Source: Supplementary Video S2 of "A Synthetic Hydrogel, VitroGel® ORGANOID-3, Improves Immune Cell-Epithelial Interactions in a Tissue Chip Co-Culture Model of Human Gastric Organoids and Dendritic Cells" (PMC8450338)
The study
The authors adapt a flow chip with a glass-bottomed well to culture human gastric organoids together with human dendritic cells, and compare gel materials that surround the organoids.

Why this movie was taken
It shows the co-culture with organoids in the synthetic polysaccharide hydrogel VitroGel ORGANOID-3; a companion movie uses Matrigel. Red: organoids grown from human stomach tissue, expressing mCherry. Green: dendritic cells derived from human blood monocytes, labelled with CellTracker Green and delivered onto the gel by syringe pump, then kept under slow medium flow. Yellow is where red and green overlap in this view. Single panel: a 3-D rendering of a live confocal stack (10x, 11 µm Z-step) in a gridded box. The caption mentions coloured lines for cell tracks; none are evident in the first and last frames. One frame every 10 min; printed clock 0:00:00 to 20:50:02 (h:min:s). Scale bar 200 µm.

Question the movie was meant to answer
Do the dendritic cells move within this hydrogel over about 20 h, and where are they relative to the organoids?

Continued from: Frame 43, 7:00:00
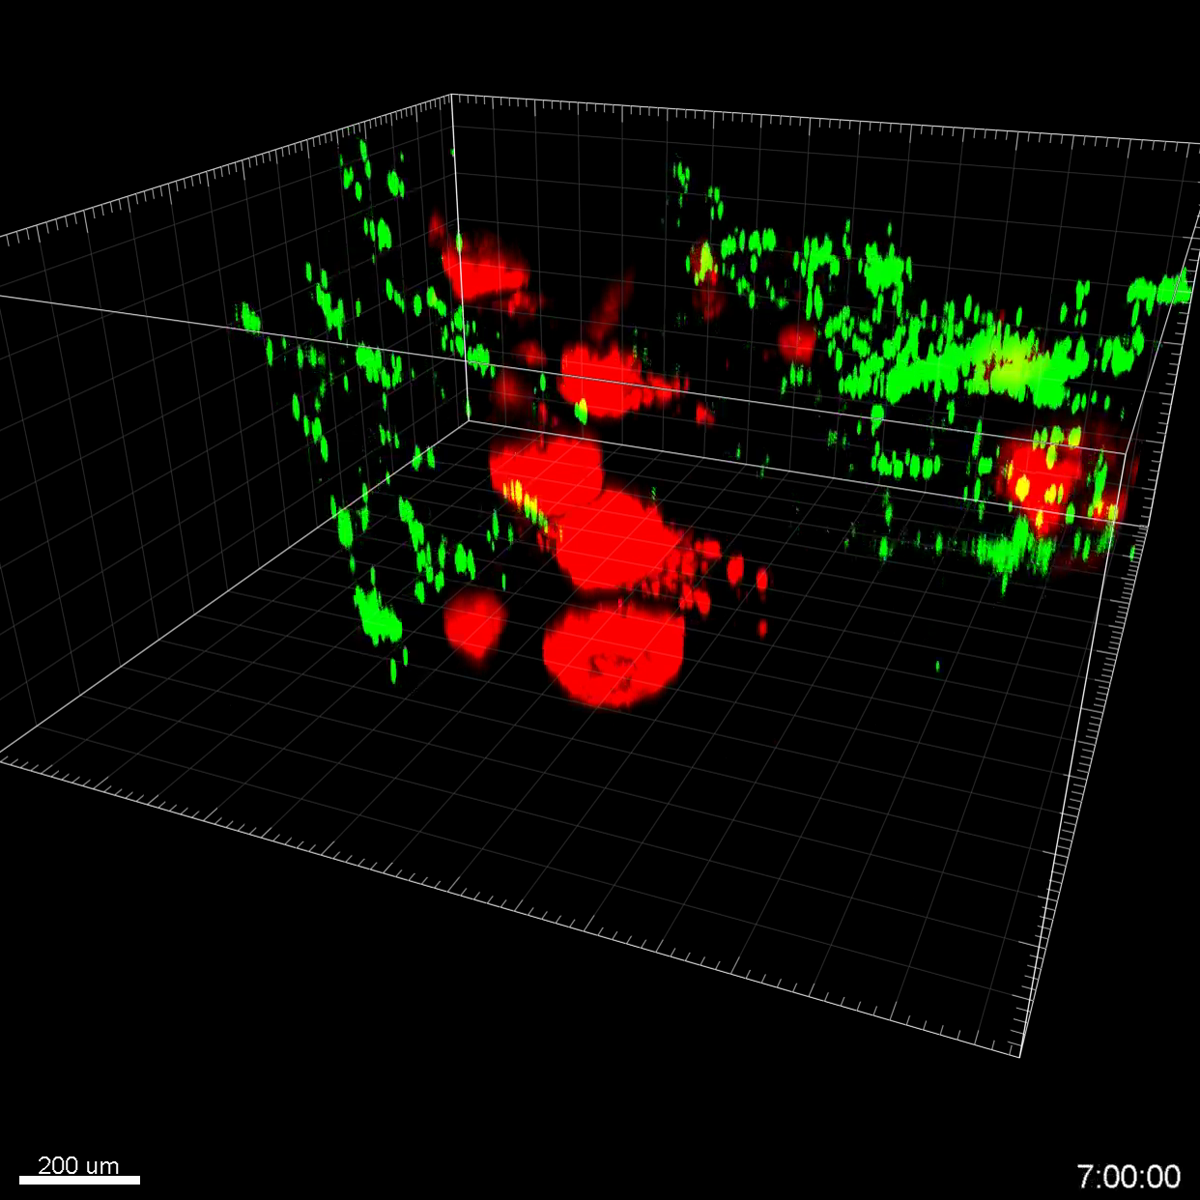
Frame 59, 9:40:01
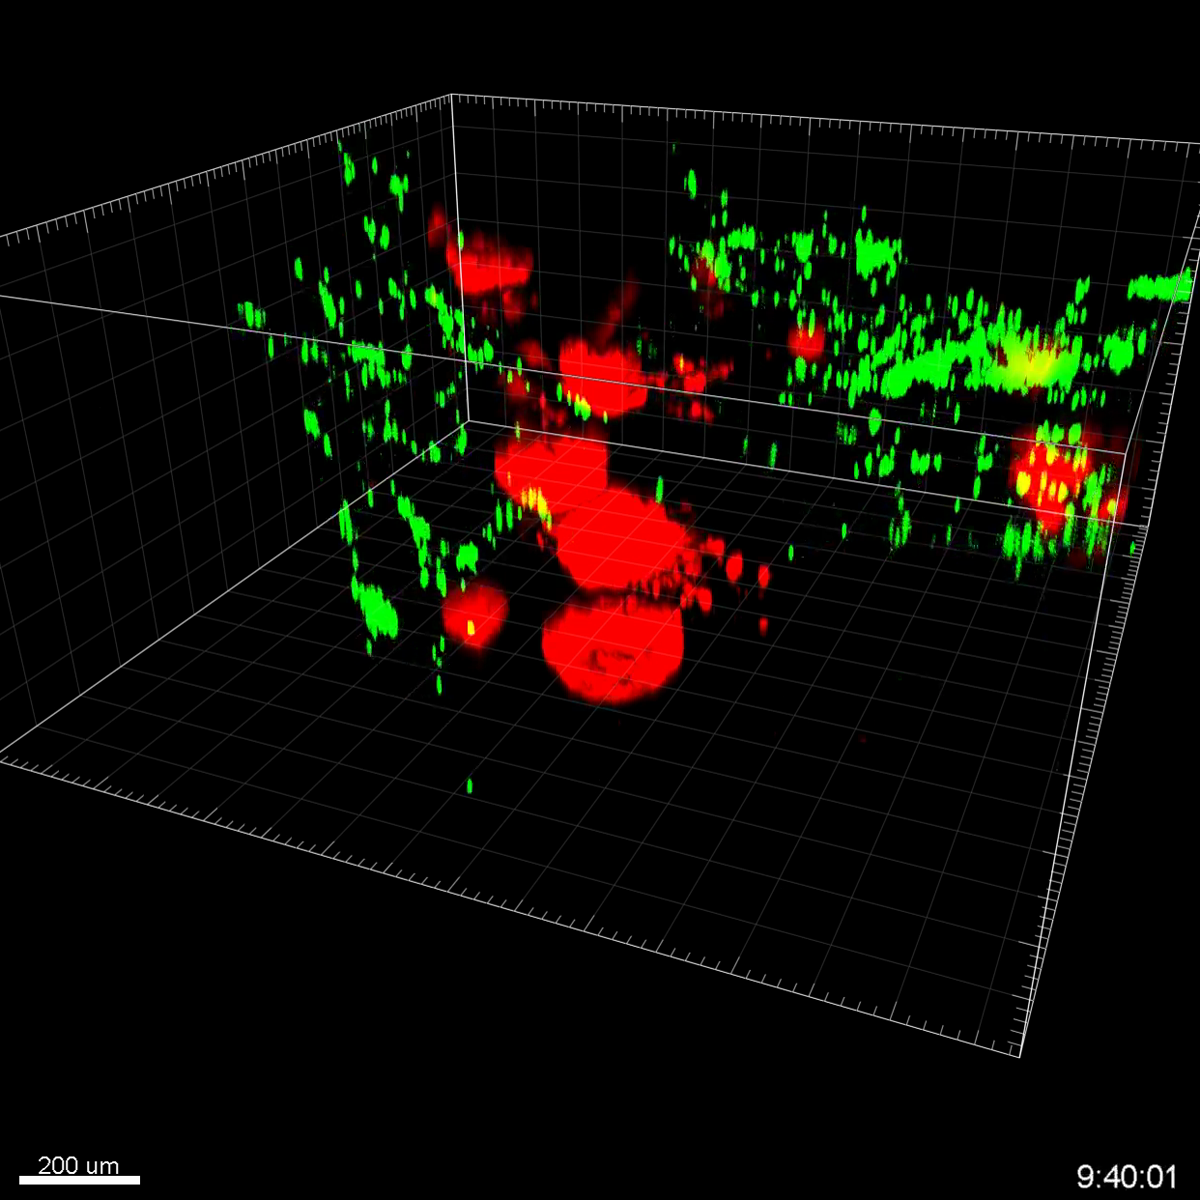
A second organoid now loses material at its frayed edge, so epithelial shedding in this gel is probably recurrent. Its mCherry fringe stays attached through 7:50, then by 8:20 has become a separate scatter reaching some 50 µm farther out, which persists to 9:40. The earlier scatter beside the fused organoid barely moves meanwhile, arguing against whole-gel drift. Local gel slip or release of loosely held cells remains likely, though fragments entering the imaged depth could look similar. A labelled cell overlaps one of the new fragments from 8:10 and stays with it, so dendritic cells may be sampling shed epithelium; uptake cannot be seen.

The dendritic clump on this organoid's underside keeps its place throughout, so that association has now lasted about 3 h. Another labelled cell sits beside the fused organoid from 7:30 to 9:40 with little movement, suggesting it too is held. Overlap with the small neighbouring organoid, absent from 5:10 to 8:00, returns at 8:10 and then persists with short lapses, so dendritic cells visit it repeatedly; entry remains unproven.

The crowd keeps its dense core and almost its whole labelled area, but a patch below the neighbouring organoid thins into separate cells from about 7:50. A few labelled cells also occupy the gap toward the fused organoid by 9:40. Slow crawling through the gel could explain this; flow or depth change could too.

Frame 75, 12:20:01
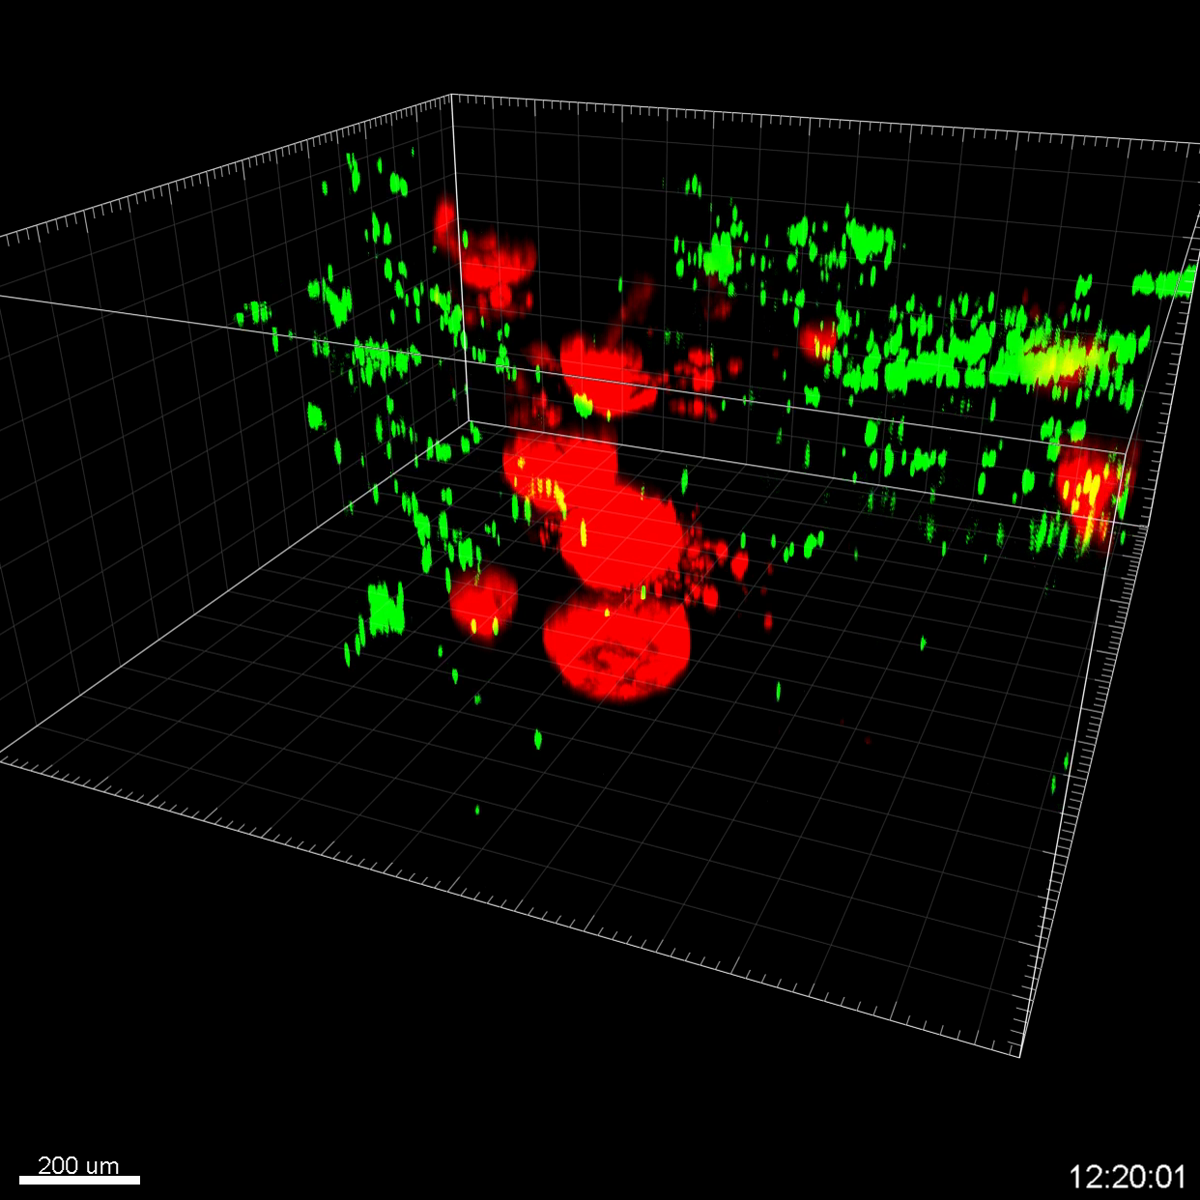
Individual dendritic cells now clearly crawl through open space around the organoids. Between 11:30 and 12:20 one CellTracker-labelled cell moves away from the small organoid by about 125 µm, roughly 2.5 µm/min, in small steps, while a labelled spot below it keeps its position and the organoid shifts only some 5 µm. Flow or gel drift would have moved both. From 11:50 another labelled cell appears at the edge of the large lower organoid and advances over its upper face by some 80 µm by 12:10, as if following the epithelium, although identity between frames is less certain.

Beside the fused organoid, where shed epithelium lies, a lone labelled cell becomes a pair by 10:20 and a row of about five by 12:20. The first cell stays fixed while others come and go around it, which fits crawling toward the fragments, perhaps drawn by debris signals, though changing depth could also deliver cells. Overlap with one fragment of the second organoid lasts to about 11:40, with no visible uptake.

A labelled cell overlaps the fused organoid's body from about 10:20 and stays near that place to 12:20, consistent with lasting contact. Overlap with the small organoid peaks at 10:20-11:40 and roughly halves by 12:20, so cells associate with it for hours but also leave.

The organoids within the crowd shift by roughly 50-70 µm, far more than the fused organoid, so uneven gel drift continues. The crowd's dense core persists.

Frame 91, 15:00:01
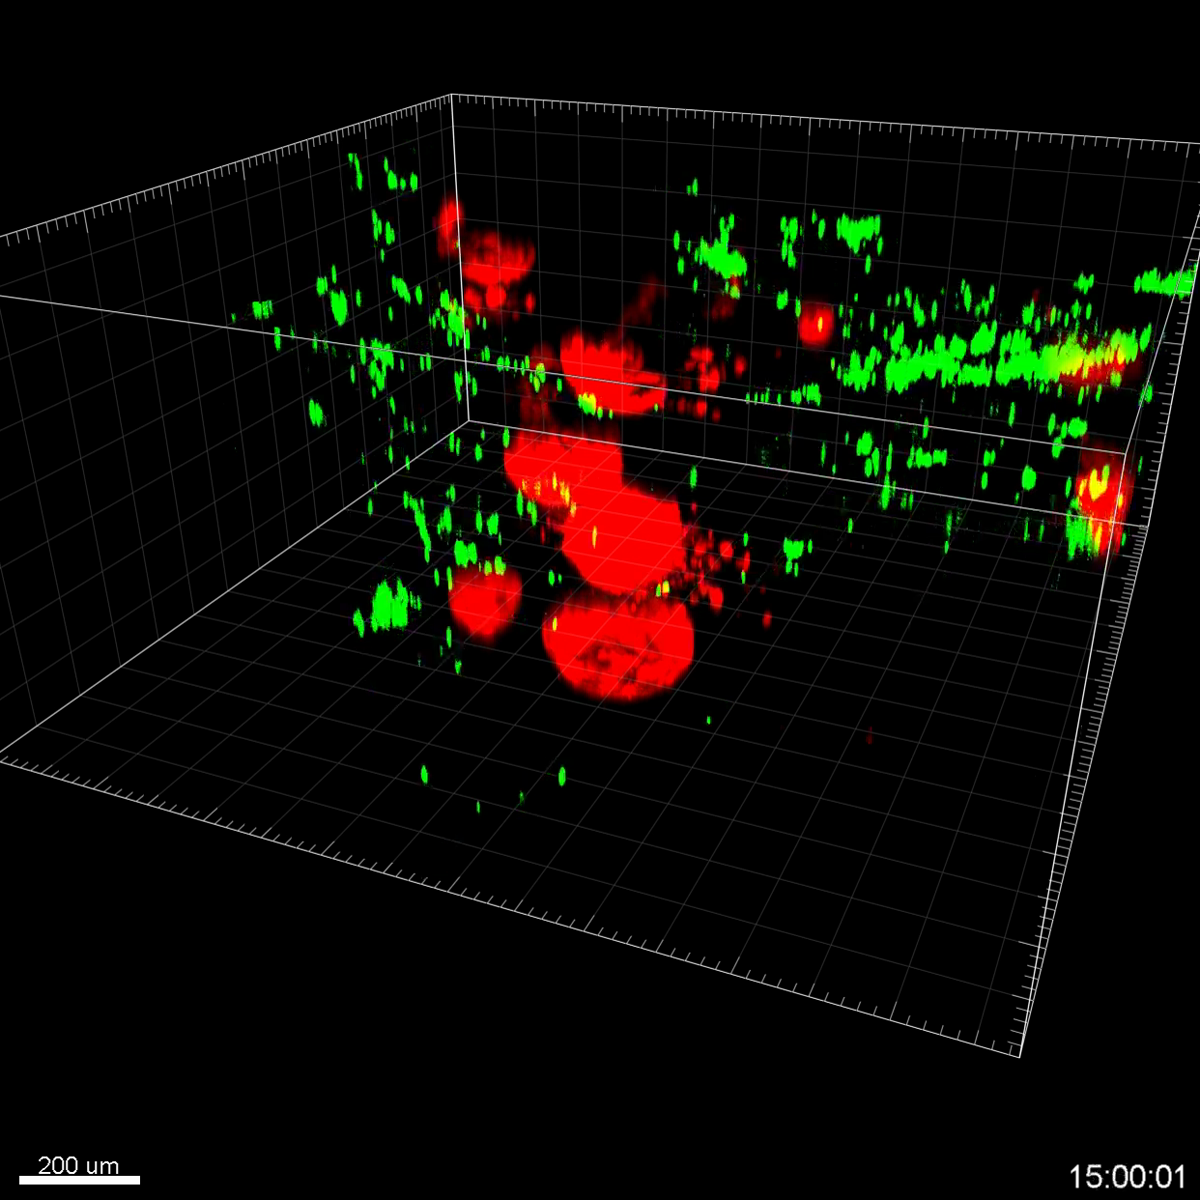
Dendritic cells patrol the surfaces and clefts of the organoids. At 12:30 a labelled cell sits on the small organoid's margin facing the large lower organoid; from 12:40 one lies at the lower organoid's edge, some 70 µm across the gap, probably the same cell. It holds there from 12:50 to 13:40, then moves about 50 µm along the epithelium into the mouth of the cleft between the two large organoids by 14:10, near 2 µm/min, while the organoids barely shift. Other labelled cells already sit deeper in that cleft, move along it by tens of micrometres, and hold from 13:40, perhaps lodged against epithelium.

Beside the fused organoid, dendritic cells draw together rather than closing on the shed epithelium, so the earlier idea of patrol toward debris weakens. Their loose row has mostly condensed by 12:50, spreads briefly at 13:10, then stays a compact clump from 13:40, some tens of micrometres short of most fragments. Dendritic cells often adhere to one another, which could explain this, though some cells may have left the imaged depth.

The small organoid loses most of its lower overlap while labelled cells border its opposite margin, so that association looks exchangeable rather than fixed. Overlap at the crowd's margin also proves intermittent. Lone cells in the sparse gel shift by tens of micrometres while one nearby stays put, consistent with individual crawling. The crowd's core persists, but its labelled area falls by about 15%.

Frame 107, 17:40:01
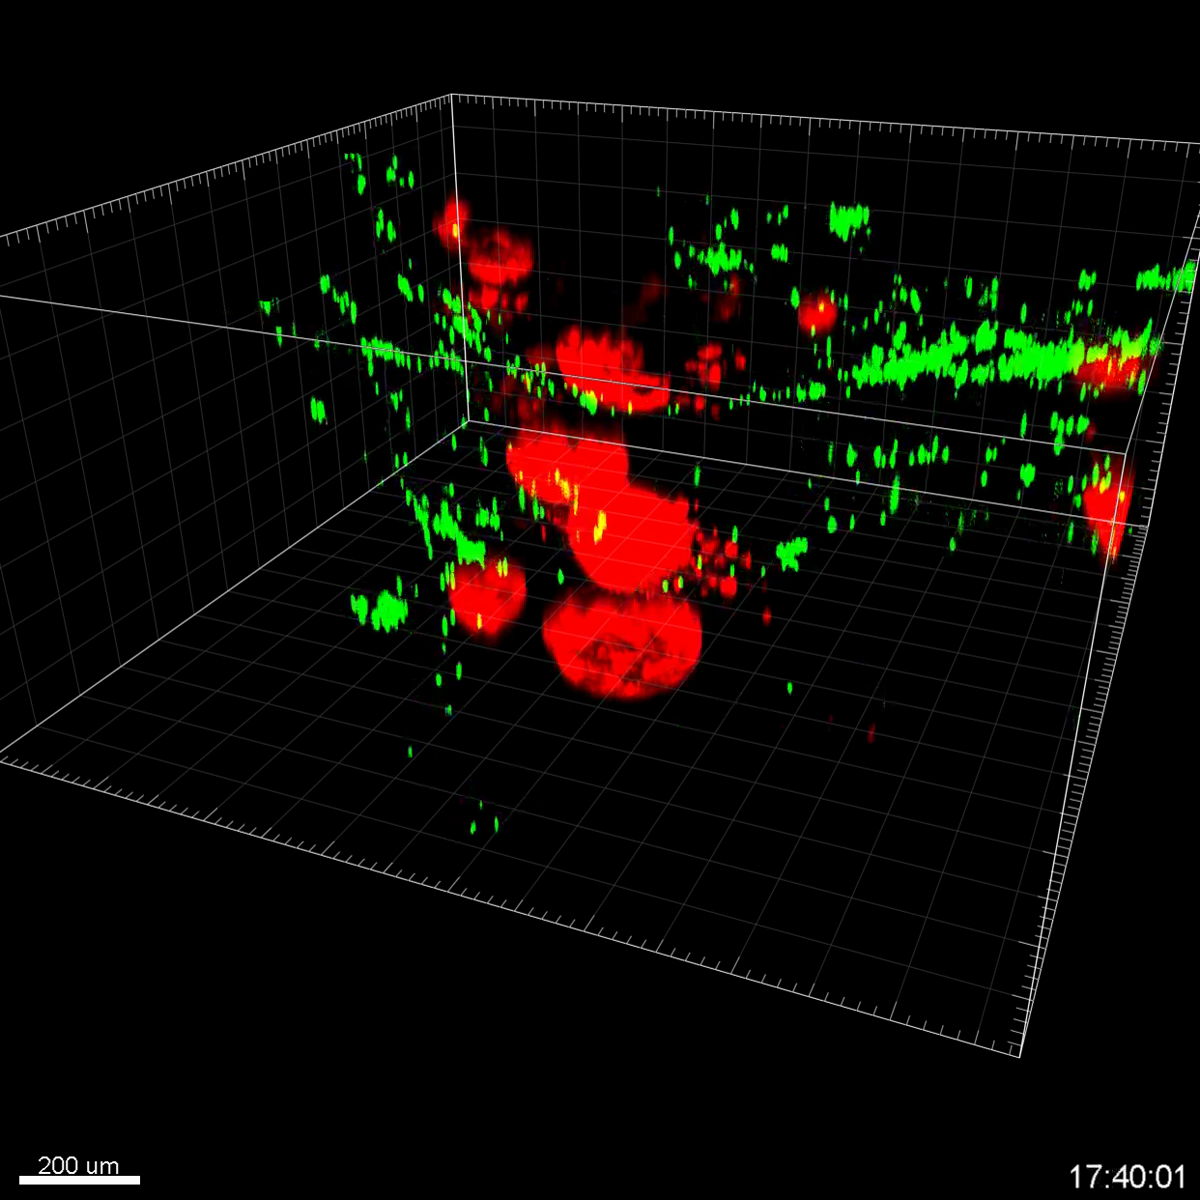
Individual dendritic cells travel long distances through the space below the organoids, in different directions. One CellTracker-labelled cell beyond the large lower organoid lingers until about 16:20, then moves outward roughly 200 µm by 17:40, about 2.5 µm/min. Another moves away from the organoids by about 115 µm between 15:50 and 17:10, near 1.5 µm/min. Meanwhile a third holds its place until 16:50, a small labelled spot beside the second track does not move at all, and the nearest organoid shifts only some 10 µm. Neither bulk flow nor gel drift explains that contrast, so this is probably active, stop-and-go crawling.

The clump beside the shed fragments loosens and condenses again by 17:40, so dendritic cell aggregation there looks reversible rather than settled. CellTracker overlap on the fused organoid enlarges, clearest by 17:40, and overlap on the small organoid more than doubles from about 16:30 as labelled cells gather above it; both suggest growing association, not proven entry.

The large lower organoid changes too: its dark spaces roughly double in extent while its outline widens by some 10 µm. A lumen filling with secreted fluid could do this, but so could movement in depth or loss of mCherry. The crowd's core persists, but its labelled area falls by about 15% and overlap with its organoids halves; drift in depth could explain that loss as well as departure.

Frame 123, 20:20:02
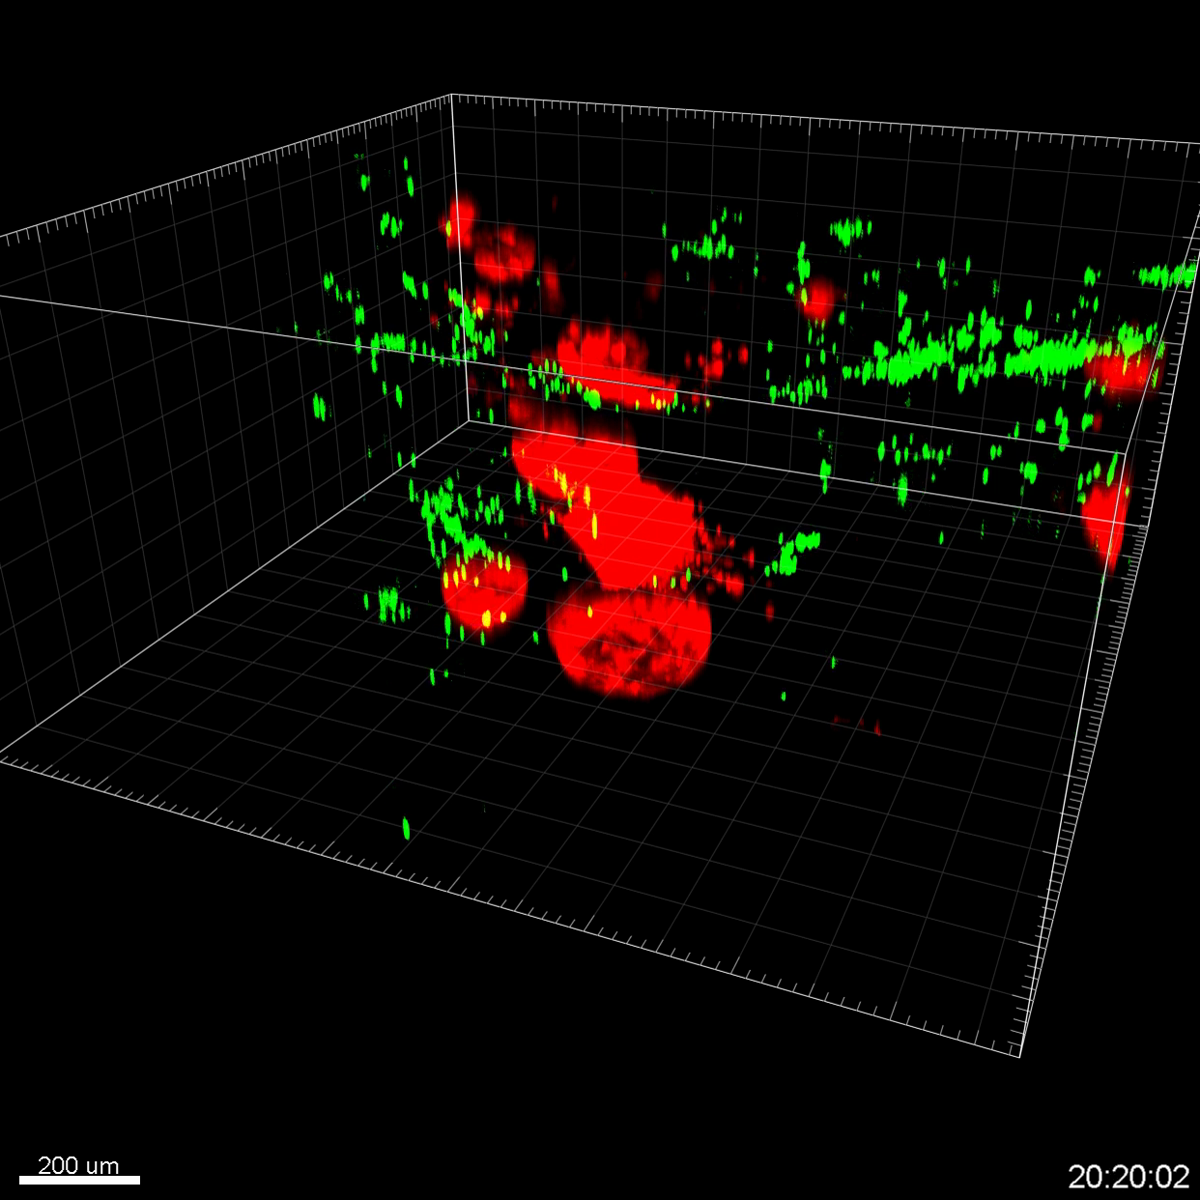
Dendritic cells increasingly associate with the small organoid beside the fused one, the best sign yet of local accumulation at epithelium in this gel. CellTracker overlap along its upper and lower margins more than doubles between 17:40 and 19:00 and then persists, while a separate clump nearby thins. Cells may have crawled from one to the other, perhaps following epithelial chemokines, but no single crossing is traceable. The organoid shifts only about 10 µm, so gel drift is a weak explanation, though cells changing depth could add overlap. Labelled cells also touch the large lower organoid's margin at about 18:20 and overlap it from 19:00; entry remains unproven.

The clump beside the shed fragments stays fairly compact to 19:50, then stretches away from them by 20:20, consistent with reversible adhesion. Fragments hardly move.

The lone cell beyond the lower organoid, if it is the same one, turns back and retraces up to about 100 µm by 20:10, with gaps in its signal, so its crawling is wandering rather than a steady departure. Farther below, labelled cells appear and vanish, with almost none left at 19:50. The spot that has not moved for hours dims at the same place until it is barely visible, so fading dye probably contributes to signal loss. The crowd thins further, which may therefore be partly fading as well as movement.

